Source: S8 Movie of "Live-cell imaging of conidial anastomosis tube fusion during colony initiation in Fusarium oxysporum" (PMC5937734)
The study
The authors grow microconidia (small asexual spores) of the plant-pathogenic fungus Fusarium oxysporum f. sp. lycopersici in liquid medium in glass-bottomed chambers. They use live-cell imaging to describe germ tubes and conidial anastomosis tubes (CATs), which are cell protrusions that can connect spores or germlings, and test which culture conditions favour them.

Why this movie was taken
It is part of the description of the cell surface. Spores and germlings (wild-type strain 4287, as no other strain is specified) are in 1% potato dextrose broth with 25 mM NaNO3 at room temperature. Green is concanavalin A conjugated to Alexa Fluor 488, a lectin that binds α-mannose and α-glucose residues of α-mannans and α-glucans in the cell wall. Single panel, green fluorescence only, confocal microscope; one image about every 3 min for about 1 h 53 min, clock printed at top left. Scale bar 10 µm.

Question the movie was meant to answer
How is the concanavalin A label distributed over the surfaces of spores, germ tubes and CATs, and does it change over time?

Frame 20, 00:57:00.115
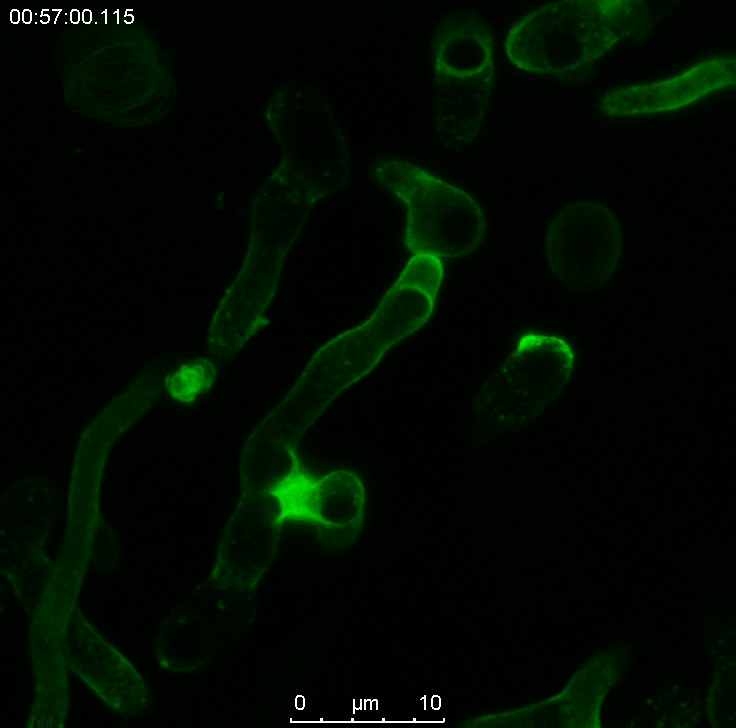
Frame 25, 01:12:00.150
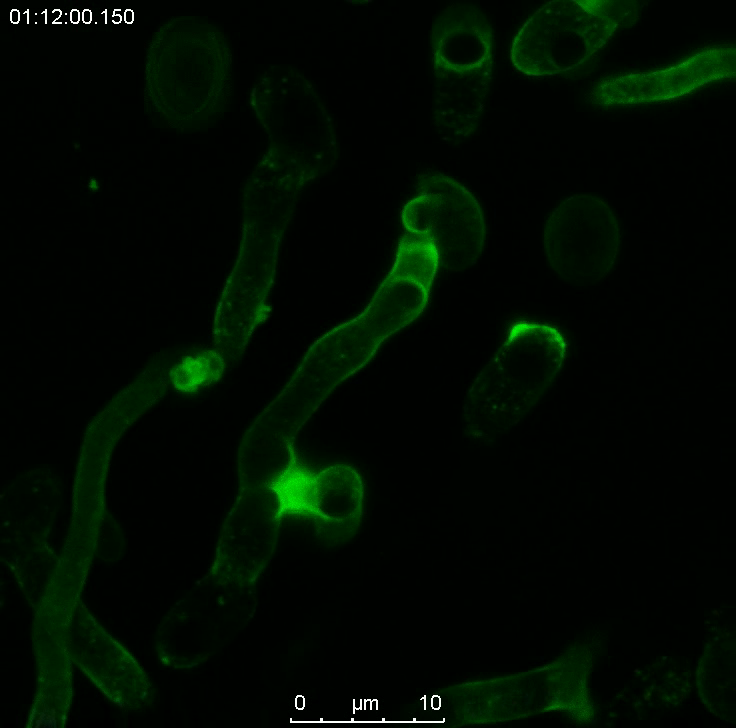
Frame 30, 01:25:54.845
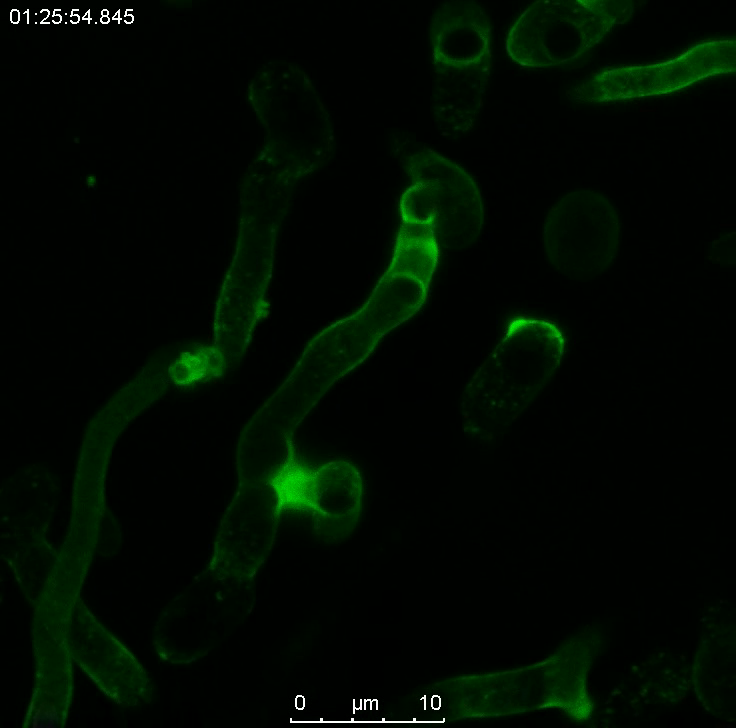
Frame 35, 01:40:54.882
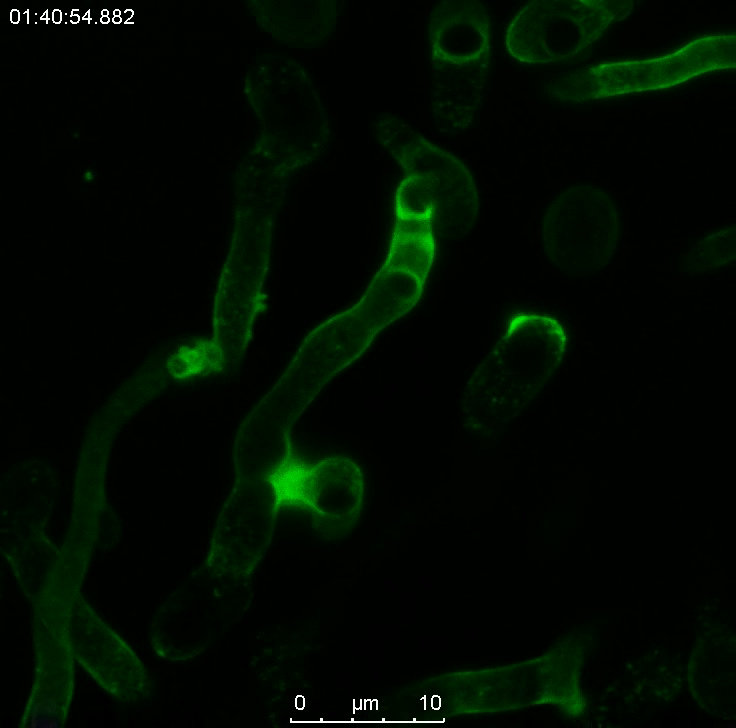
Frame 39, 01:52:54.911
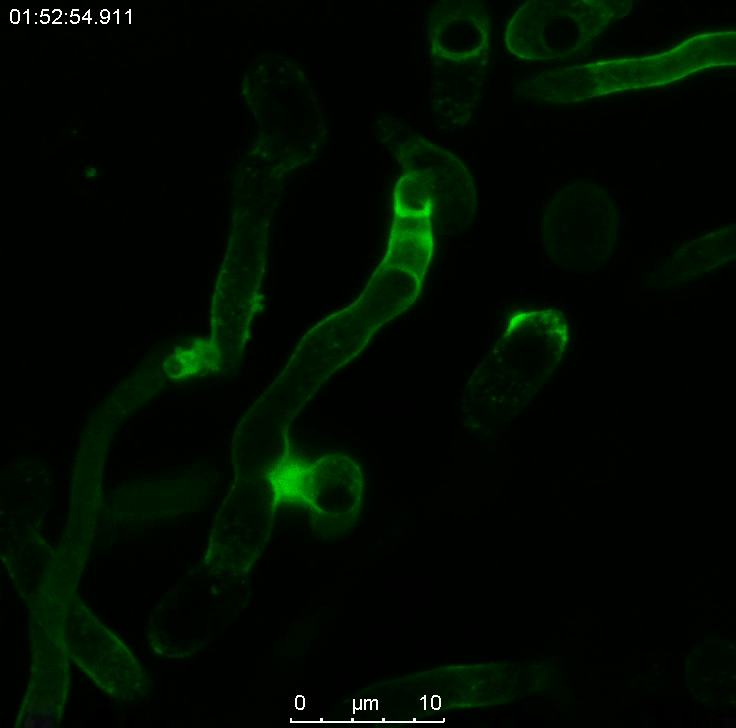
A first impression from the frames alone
After a growth pause, new tip wall emerges with weak label and an abrupt border against older wall. Frames: the tube stalls from about 24 min and its end shows a labelled rounded rim. Later a faint tapered apex advances to about 4 µm while the strongly labelled wall behind barely moves. Early in the movie, new wall gained label within minutes. The late wall did not. Inference: the sharp step works like a pulse-chase mark for apical growth. Restarted growth may also build a different or masked wall, or push through the old labelled apex instead of stretching it. Low free lectin is the main alternative.

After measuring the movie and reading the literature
Restarted fungal tip leaves its old cap behind
In one fungal germ tube, growth stopped for about half an hour and then restarted, and the new tip came out of the fixed, ragged rim of the old, brightly stained end carrying only about half as much of a sugar-binding stain.

What could not be tested comes first. There is no second lectin pulse and no z-stack, so why the new wall is faint, and whether the old cap broke or softened, stay open. The case is one germ tube of one examined, in the only movie with this stain.

In that tube of Fusarium oxysporum, growth stops and restarts, and the concanavalin A label records it. I registered each frame to the tube's own wall texture, so drift and a large swing around frames 7-9 drop out. The tip advances 2 µm in 21 min (0.11 µm/min), is still from 24 to 51 min (0.005 µm/min), creeps from about 54 min, then extends at 0.084 µm/min to about 4 µm beyond its resting place. Regrowth begins about six frames before the reader's window. The pause follows the swing directly, so it may have been provoked.

The border between bright and faint wall stays within 0.2 µm of the stalled apex from frame 9 to 39. It is ragged, and the faint apex comes out off-centre before filling to full width. New surface was added ahead of a fixed rim; the old cap was not stretched as a whole.

The new wall carries about 0.55 of the old wall's axial signal and less than half at the edge. The claim that late wall gained no label is wrong: it rose from about 10 to 23-28 in 20-25 min, then levelled off. At equal age, wall made before the pause was brighter (axial 30-39 against 22-27; edge 45-60 against 28-35), with about 3 min uncertainty in age.

Several measurements cut against a strong reading. The tip blurs in frames 20-24, and the new edge is softer than the old until frame 39, so the ratio is biased low. The step broadens when the ramp in the new wall is included. Other cells dim over the movie. A tilting old tip still does not explain a steady 4 µm advance over a fixed border, and Fig 11's brightfield shows an extension there.

I favour an ordinary account: label accumulates as wall ages, the resting cap collected more, and younger wall met less free lectin. Lectin was not exhausted, since new wall was still labelled and the fusion region brightened. A chemically distinct restart wall is possible but untested. Another conidium's projection also emerges pale from a bright collar, without a recorded pause.

The paper does not mention this event (Figs 10-13). The nearest opened work is Aspergillus nidulans, where arrest thickens the tip wall and restart thins it (PMC9882835). What remains new is the fixed collar, in one cell.

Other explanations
1) DEFOCUS OR TILT of an old tip. Active as a bias: frames 20-24 are blurred, collar edge sharpness falls from 0.25 to 0.13 and recovers, and the new edge is softer in frames 29-38 (0.10-0.15), so the new/old ratio is biased low. Against it as the whole story: steady advance of about 4 µm over a fixed border; in frame 39 the new edge is nearly as sharp as the old (0.207 against 0.245) but less than half as bright (41 against 87 for the collar); Fig 11D brightfield shows an extension there, partly under lettering. About 0.1.
2) FREE LECTIN RUNNING LOW. Partial cause, about 0.35: successive wall segments level off lower. Against full depletion: restart wall gained label, and CAT-region p95 rose 122 to 154 between frames 27 and 39 (may include focus).
3) DIFFERENT OR MASKED RESTART WALL. About 0.2; not separable from rival 2 here.
4) STRETCHING AND DILUTION of the old cap. About 0.05: fixed border, collar does not dim. A small central patch could have been thinned or carried forward.
5) RUPTURE THROUGH THE OLD CAP versus soft re-expansion of part of it. Undecided, about 0.5 each.
6) BLEACHING, saturation, splicing. The round spore (p95 27 to 15), the bright cluster (55 to 37) and the old wall midband (59 to about 50) all fall, from bleaching or focus; this would dim old wall and shrink the step, not create it. Tube below saturation (maximum about 155 in the three frames printed). About 0.02.

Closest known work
NEAREST, opened: PMC9882835, A. nidulans with live Con A/WGA on the outer wall. Growth arrest (sorbitol, benomyl, a secretion mutant) thickens the tip wall; at restart after sorbitol thickness falls back. Same: live lectin, arrest then restart, wall change with arrest. Differs: imposed arrest, another fungus, thickness instead of lectin amount; no fixed labelled collar in the passages read.
What is left as new: one F. oxysporum tube in which the stalled apex stays as a fixed, ragged, Con A-bright collar while fainter wall extends ahead.
PMC4454578 (opened), Scedosporium boydii: germ tubes Con A-bright, mother conidia mostly not. Same: Con A differs between older and newer wall. Differs: opposite sign, static, germination rather than restart.
PMC5937734 (source, opened): same movie, question about CATs.
PMC12345142 (title and abstract opening only): wall remodelling in F. oxysporum hyphae entering microspaces; no restart result seen there.
Established knowledge, not checked here: hyphae insert wall at the apex, so labelled older wall is left behind, and can re-grow from within an arrested apex.

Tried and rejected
First straightening attempts failed on the segmentation threshold; tip-anchored alignment mis-tracked frames 15 and 19 and was replaced by rigid registration. Phase correlation for field drift failed on compressed black background; template tracking used instead. The late rise in collar edge brightness (frame 18: 50, frame 35: 91) was not read as label gain, because the midband stayed flat and the focal plane changed; if it were label gain it would speak against lectin depletion. The lower-right cell was rejected as a second case because it drifts out of focus. Five literature searches returned no lectin-labelled restart collar; the searches cover titles and abstracts only, so older lectin work may be missed. Not run: a count of pauses in brightfield movies, because the call limit was reached and they carry no wall label.

